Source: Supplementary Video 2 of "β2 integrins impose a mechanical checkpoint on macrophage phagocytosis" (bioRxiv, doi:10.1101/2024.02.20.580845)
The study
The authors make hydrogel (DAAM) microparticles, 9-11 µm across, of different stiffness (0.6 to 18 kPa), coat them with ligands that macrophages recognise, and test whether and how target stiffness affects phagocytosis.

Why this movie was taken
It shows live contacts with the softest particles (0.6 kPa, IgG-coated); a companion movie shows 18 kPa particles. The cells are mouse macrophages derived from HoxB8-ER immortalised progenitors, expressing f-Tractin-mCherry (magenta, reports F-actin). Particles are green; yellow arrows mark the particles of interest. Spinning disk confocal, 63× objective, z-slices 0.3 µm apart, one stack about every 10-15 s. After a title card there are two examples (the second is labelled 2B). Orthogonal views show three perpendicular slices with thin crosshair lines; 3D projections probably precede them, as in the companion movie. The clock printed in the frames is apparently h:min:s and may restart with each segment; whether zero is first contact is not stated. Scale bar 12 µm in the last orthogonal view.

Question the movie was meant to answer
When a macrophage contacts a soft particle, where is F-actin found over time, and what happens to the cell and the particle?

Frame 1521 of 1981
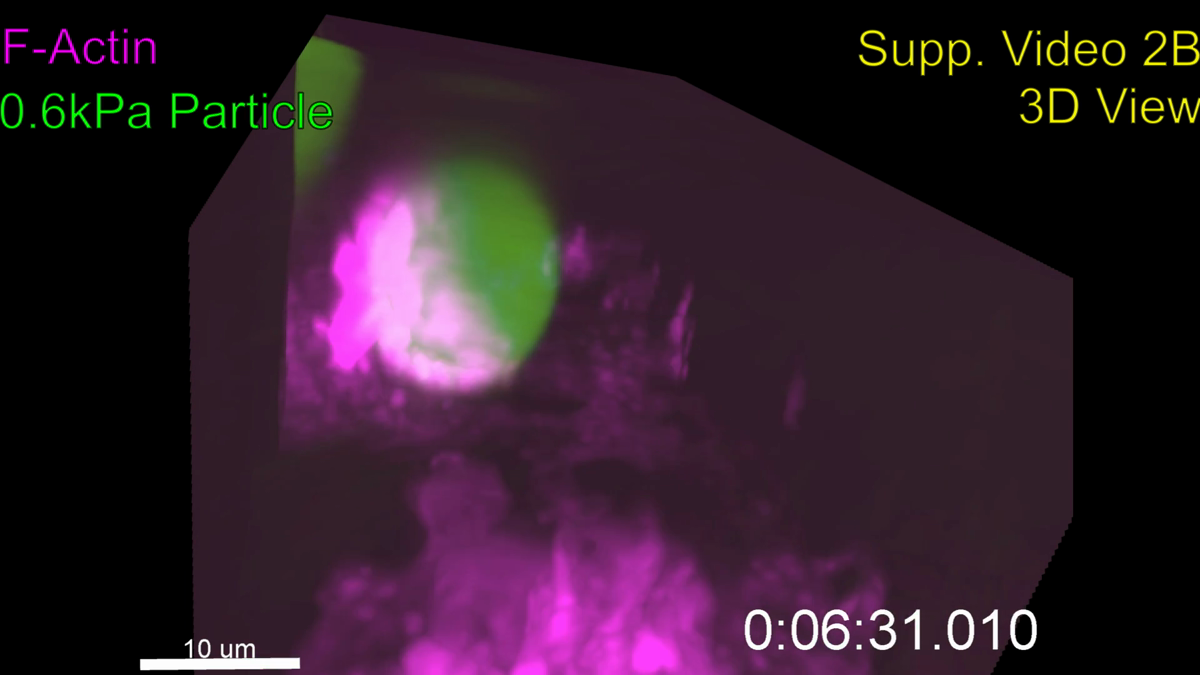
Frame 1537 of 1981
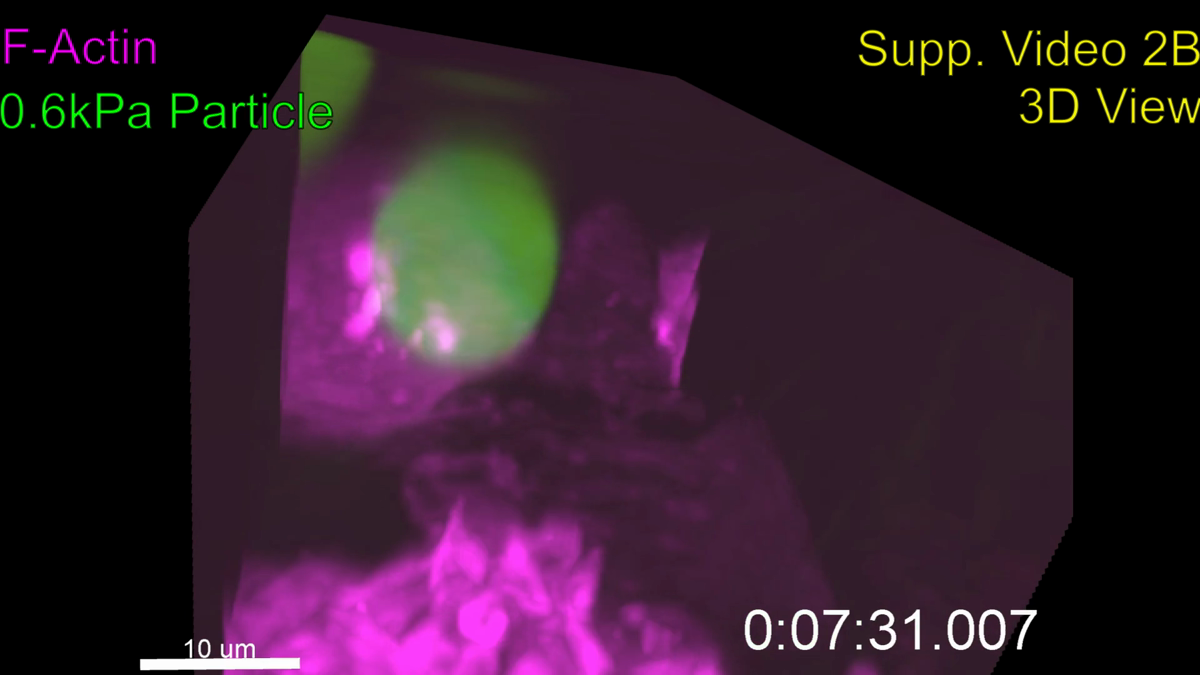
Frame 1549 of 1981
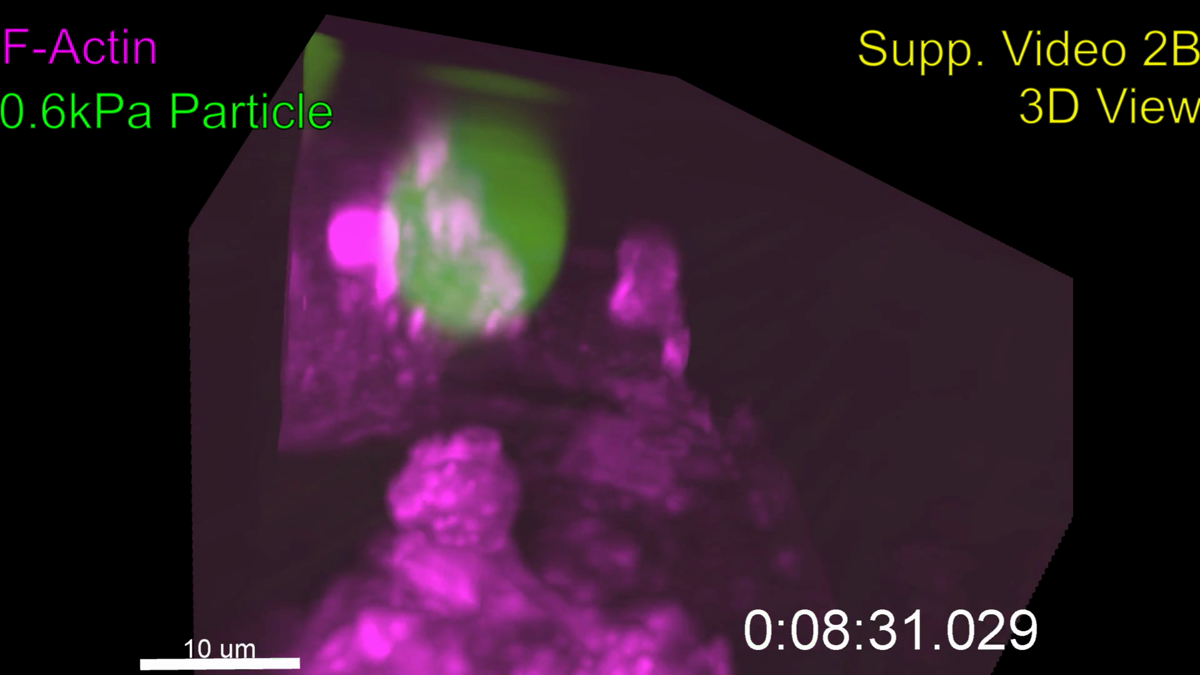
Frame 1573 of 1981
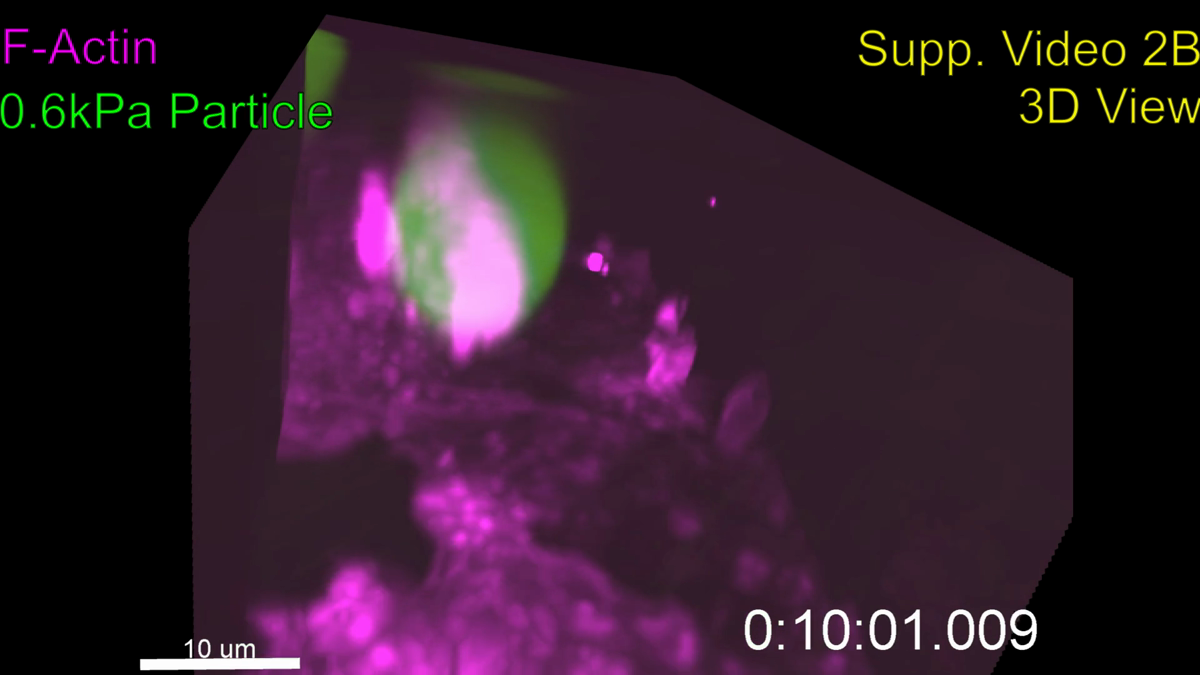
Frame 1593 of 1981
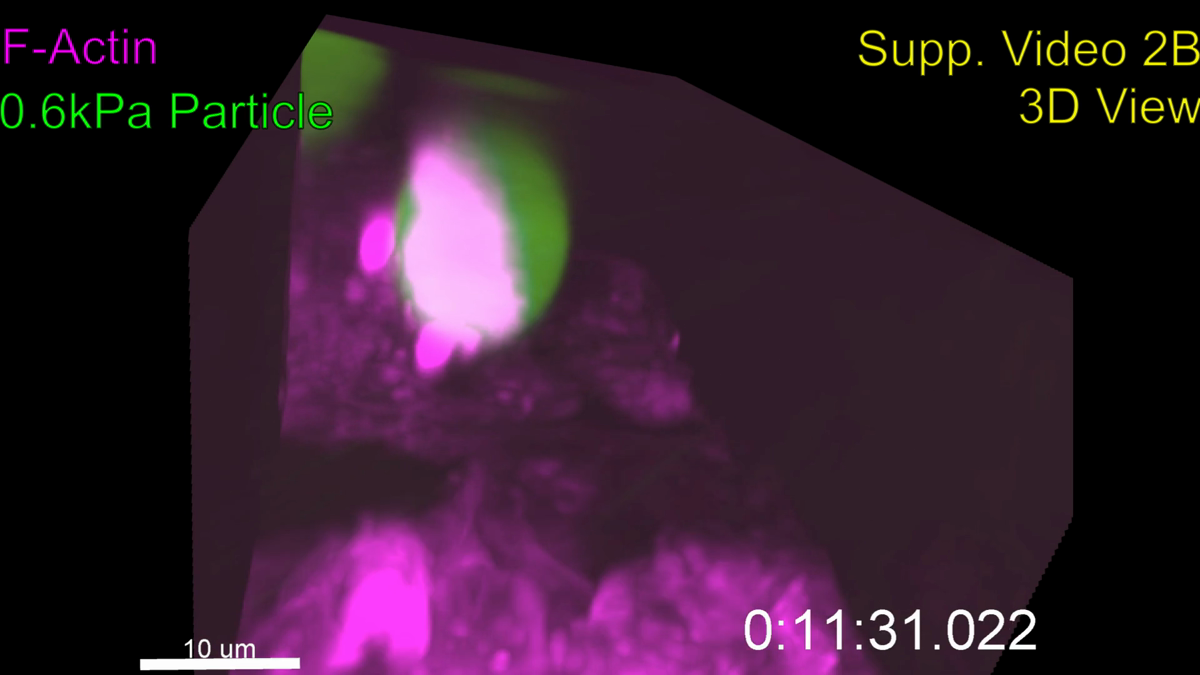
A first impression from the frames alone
Macrophage loses nearly all cup F-actin within about 30 s while keeping the particle, then restarts assembly. Seen in frames: the dense f-Tractin sheet at 6:31-6:46 is reduced by 7:31 to a few clumps and a diffuse haze. By 8:31 clumps are returning. Per the notes, the drop falls between 7:01 and 7:31. The particle hardly moves and the cell body stays bright, so bleaching or focus loss is an unlikely cause. In section a smooth diffuse sleeve stays around the particle, so the membrane cup probably persists without its dense filaments. Established knowledge: Fc receptor cups normally clear actin from the base as the rim advances or closes. Inference: this is a whole-cup reset without closure or release, perhaps a calcium pulse activating severing proteins, or a PI(4,5)P2 or PI3K switch. A stalled cup may be excitable instead of frozen.

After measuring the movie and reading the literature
A stalled macrophage cup loses, then rebuilds actin
In one filmed contact, a macrophage stuck part-way around a soft bead lost most of the dense actin holding it within about 15 seconds, kept the bead, and rebuilt a differently arranged cup over the next minutes; similar on-off actin patches appear on a stiff bead in another movie.

What triggers this event cannot be tested here: there is no calcium, lipid or membrane probe. It was seen once, in 1 of 3 filmed soft contacts.

In example 2B a macrophage holds a 0.6 kPa bead in a dense, half-closed actin cup. Between 7:16 and 7:31 the bright share of the bead's visible area drops from 0.40 to 0.055, then to 0.024. It returns to 0.36 by 9:16 and 0.58 by 11:31. Orthogonal slices agree. Background is steady and a neighbouring bright mass stays bright, so this is not bleaching or a lost stack.

The first reader took the bright mass as the same cell's body. It is probably a neighbour. The visible part of the holding cell does change: its edge smooths, puncta fade and haze appears. Diffuse signal rises from 56 to 84 one stack before the cup falls and peaks at 97; the sleeve under the bead goes from 62 to 117 and back. Disassembly with probe spreading through the cytoplasm is the natural inference. Against it, the cell's area in that slice doubles at the same time, so a change of shape also contributes. The bead is kept, lifts roughly 2-3 um, and one dense clump survives. The rebuilt cup is arranged differently and has not closed at 16:31.

Example 2A shows nothing similar in 40 minutes, and 3A loses actin more slowly while closing. An unexpected control cuts the claim down: on one stiff 18 kPa bead in Video 1C, dense actin appears and vanishes twice, peaking at 0.27 at 4:30 and 0.13 at 5:45, each gone within 30 s. Rapid actin cycling on a bead is therefore not special to soft targets or stalled cups. What 2B adds is that a large, long-lived cup was lost, with changes beyond the cup.

Two readings are close. A cup-level actin cycle has support from 1C, from repeated rings in abortive closure (PMC10399989) and from oscillating rings in flat phagocytosis. A cell-wide, calcium-type reset fits the haze and the speed (PMC5140269), but is inferred.

The source paper does not report the collapse in the passages and figures read. It describes individual protrusions dissolving and a network lasting the whole recording; in 2B that network is interrupted for about a minute. Deciding tests: calcium, PI(4,5)P2 and membrane probes, and event counts in many stiff and soft contacts.

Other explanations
1. Cup-level actin cycle (excitable network or PI(4,5)P2/PI3K switching), p 0.4. For: two on-off patches on the 1C stiff particle, about 75 s apart; repeated rings and actin oscillations are published; the loss at 7:16 is uneven. Against: in 2B haze and smoothing extend beyond the cup.
2. Mechanical trigger (base detachment, cell rounding, membrane damage), p 0.15. For: slice area doubles, sleeve thickens, particle lifts. Against: most lift follows the loss.
3. Contact by the ruffling neighbour, p 0.05: coincidence in time only.
4. Loss of f-Tractin binding without filament loss, p 0.05: not excludable with one probe.
5. Acquisition, focus, bleaching or rendering artefact, p below 0.05: two renderings agree; background and neighbour are stable.
6. Ordinary base clearing at closure: rejected in 2B because dense actin returns; fits 3A.

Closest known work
PMC10399989 (Nir2/Nir3; passages opened), nearest in setting: repeated actin-ring formation in apparently abortive closure on IgG particles, 32% of events in edited cells against 4% in controls. Same: repeated actin assembly in failed engulfment. Differs: no dispersal of a whole dense cup, no soft particle.
PMC5140269 (Wales 2016; passages opened), nearest in kinetics: calcium-mediated actin reset, cortex loss within seconds and reversal within minutes in many cell types. Differs: no phagocytic cup; here no calcium readout.
PMC12111861 (review; passages opened): actin rings oscillating with 166 s period in 2D phagocytosis, calcium-coupled actin waves. Differs: flat surface.
PMC13142426 (Myo1e/f; passages opened): stalled cups and repeated engulfment attempts on DAAM particles in knockout RAW cells. Differs: premature contraction.
PMC12873970 and PMC12716991: search abstracts only, not opened. Actin flashes on phagosomes are recalled, not found by search; a lead only.
Left as new: one dense stalled cup on a soft particle seen to disperse and rebuild without release.

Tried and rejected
Rejected: bleaching, exposure or lost stack; rendering-only effect; cup leaving the volume; ordinary closure. Dropped: the claim that stiff contacts lack rapid actin loss; a pooled scan was ambiguous, and per-particle tracking plus viewing showed two patches in 1C. Weakened: cytosolic rise as proof of released probe, because slice area doubled at the same time. Not possible: signal conservation (saturated display) and ER actin (nucleus mostly out of view). Particle shape relaxation: no abrupt change (length 101-102 px, 7:16-7:46); later shrinkage is confounded by the fixed slice plane.

